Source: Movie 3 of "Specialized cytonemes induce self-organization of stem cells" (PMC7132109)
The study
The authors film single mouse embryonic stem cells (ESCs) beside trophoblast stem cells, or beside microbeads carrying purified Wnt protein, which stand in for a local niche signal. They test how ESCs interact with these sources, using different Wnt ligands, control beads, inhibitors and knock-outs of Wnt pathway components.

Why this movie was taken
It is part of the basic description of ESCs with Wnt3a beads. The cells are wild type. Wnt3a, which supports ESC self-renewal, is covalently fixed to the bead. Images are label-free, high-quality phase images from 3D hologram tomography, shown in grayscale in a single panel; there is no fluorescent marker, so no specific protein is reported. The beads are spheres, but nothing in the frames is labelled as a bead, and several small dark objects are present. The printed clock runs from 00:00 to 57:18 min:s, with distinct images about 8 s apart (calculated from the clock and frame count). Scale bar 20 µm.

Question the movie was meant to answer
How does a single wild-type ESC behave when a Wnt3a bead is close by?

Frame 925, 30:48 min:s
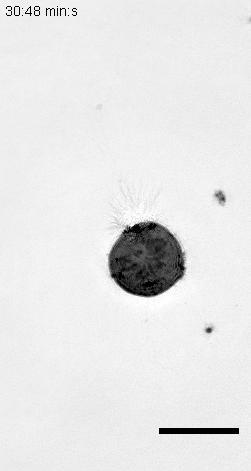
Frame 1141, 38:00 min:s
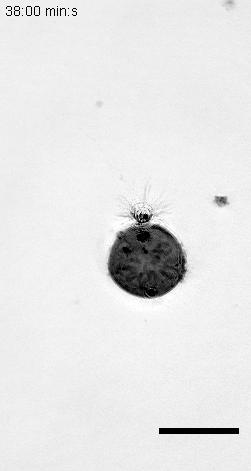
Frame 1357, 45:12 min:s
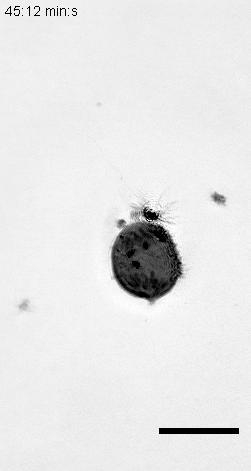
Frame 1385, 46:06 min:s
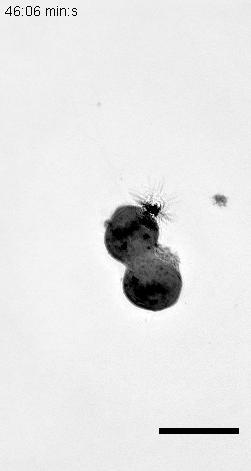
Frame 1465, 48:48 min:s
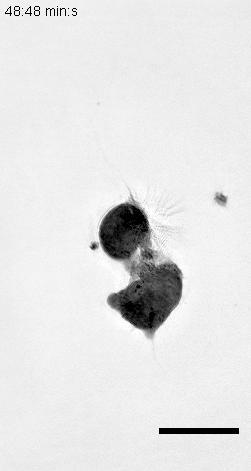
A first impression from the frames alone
Spindle may tip from end-on to in-plane just before anaphase. Seen: from 34:24 to about 42:36 the rod-like chromosomes form a rosette around a pale centre. By 44:12–44:30 they form a band, and from about 44:36 the band splits within the image plane. The notes read this as late congression. Inference: a long-lasting rosette is also how an aligned plate looks when viewed down the spindle axis, so the spindle could have stood roughly vertical for minutes and then tipped by up to 90° within about a minute or two of anaphase. The final axis would then be set late, after the bead had already been held at the margin for more than 15 min. Incomplete congression followed by a quick alignment remains possible.

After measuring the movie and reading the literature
Spindle may swing flat just before chromosomes part
In the one dividing mouse stem cell filmed with a Wnt3a bead, the chromosomes keep a wheel-like arrangement for about twelve minutes by the printed clock, then collapse into a bar and start to part within about half a minute, perhaps because the division machinery turned into the image plane late; no side view or labelled pole was available to test this.

What is seen is secure for one cell: in 1 of 1 mitosis the chromosomes pass from a wheel to a bar just before they part. What is inferred, that the spindle tipped, could not be tested. That needs side views of the original tomograms, labelled poles and more divisions, and none was available.

Rod-like chromosomes around a pale centre are recognisable from about 31:42 and still at 44:06, later than the first reader thought. By the printed clock the lower arc then moves about 4.5 µm to the centre in 24 s, a single band stands at 44:24, and two peaks appear at 44:36. The 30 s shift exceeds every earlier one in the rounded cell. Debris stays equally sharp and the background is steady during this collapse, so a splice or refocus is unlikely. The image does darken, and the background changes during the later split, possibly from drifting debris.

A turning plate remains the better reading, about 50%: a plate looks like a wheel down its axis and like a bar edge-on, and anaphase normally waits until all chromosomes are attached. Several measurements count against a simple 90-degree turn. By 42:30 the wheel was a horseshoe. Mainly the lower side moved. Of two inner droplets only one moved with the band; the other moved no more than droplets at the cell edge. Centre contrast had dipped almost as far earlier and had faded beforehand. A partial turn fits better, and late gathering of a prometaphase ring stays possible at about 30%.

The timing is a clock reading. The sisters seem to separate by 8 µm in 24 s, faster than usual mammalian anaphase. Turning may have continued into anaphase, or the clock may run slow; I found no stated interval, and outline changes did not settle it.

The bead's part is untested. The final axis lies 6-7 degrees from the bead's direction before anaphase but about 23 degrees from it at 45:42. Movies 4-8 show no mitosis in the frames viewed, so there is no repeat and no control.

The source paper states only that the bead orients the division; Figs 1-2 and the passages read do not show this event. Spindles turning into the plane before anaphase are known in fly wing disc, measured with labelled poles; the group's follow-up measures the angle at anaphase only. What is left as new is possible lateness in one bead-bound stem cell. Side views at 42:00-45:00 could decide it.

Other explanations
(a) Late congression of a prometaphase ring or crescent, spindle already near the plane: about 30%. For: horseshoe, one-sided movement, one inner droplet nearly still; rosettes are a known early prometaphase form. Against: about 12 min of rosette; one fast collective shift immediately before anaphase.
(b) In-plane shift or straightening of a bent plate, with or without oblique tilt: about 12%. For: mainly the lower arc moves. Against: earlier radial rods on several sides.
(c) Change of focus, reconstruction plane, display, or missing frames: about 7%. For: dark fraction rises and background difference rises at 1339-1345. Against: progressive movement over five sampled frames, unchanged debris sharpness, flat background during the collapse. A uniformly compressed clock is not excluded: outline change at 60 nominal s is 143 µm² in movie 3, 75 in wild-type movie 4, 154 in movie 8.
(d) Whole-cell rolling: about 1%; bead stays at 90-91 degrees through 1333 and peripheral droplets barely move.
Bead as cause: untested (1 cell, no control).

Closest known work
Nearest: PMC4958339 (opened), fly wing disc: 22 mitoses followed with labelled centrosomes; out-of-plane angles nearly random at first, 58% above 30 degrees when the spindle forms, oriented about halfway between NEBD and anaphase. Same: out-of-plane spindles turn into the plane before anaphase. Differs: there the correction is earlier and measured directly. It cites chick neuroepithelium with Dlg knockdown, random in metaphase but largely normal at anaphase (primary not opened).
Same system: PMC8177892 (opened): ESCs with Wnt3a beads, 2D angle at anaphase only, 1 min brightfield; wild type biased to Wnt3a, not inactive, beads. No pre-anaphase course or depth angle in passages read.
PMC5839792 (opened): Xenopus epithelial spindles turn slowly then oscillate; anaphase is tied to reaching position; in-plane.
PMC5832872 (opened): prometaphase rosette as ordinary; supports rival (a).
Abstracts only: PMC6959978 (telophase correction), PMC6912651 (label-free tomography of mitotic chromosomes). Habib 2013: the id tried was not in the open collection.
Left as new: only the possible lateness (seconds before anaphase by the clock) in a bead-bound ESC, from 1 cell.

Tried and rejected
Ellipse aspect and best-centre radial order: do not separate rosette from band. Centre-annulus contrast and m2: change at the event but earlier dips or overlaps are similar. Whole-frame differences: no duplicates among decoded frames, no splice at the event. Region-wise gap test: no jump during the collapse; background rise during the split, cause untested. Optical flow: lower half drifts up at -0.9 to -2.4 px/step at 1321-1330 (baseline SD 0.65), supporting but weaker than the axis profile. Clock check from outlines: inconclusive. Dark-pixel fraction: rises through the event, not a clean tilt measure. Anaphase starting before the tilt: considered because separation is so fast; the single band at 44:24 argues against a large earlier separation. Bead alignment: dropped as support, since the result depends on the time chosen (6-7 degrees using the bead before anaphase, about 23 degrees using the bead at 45:42).

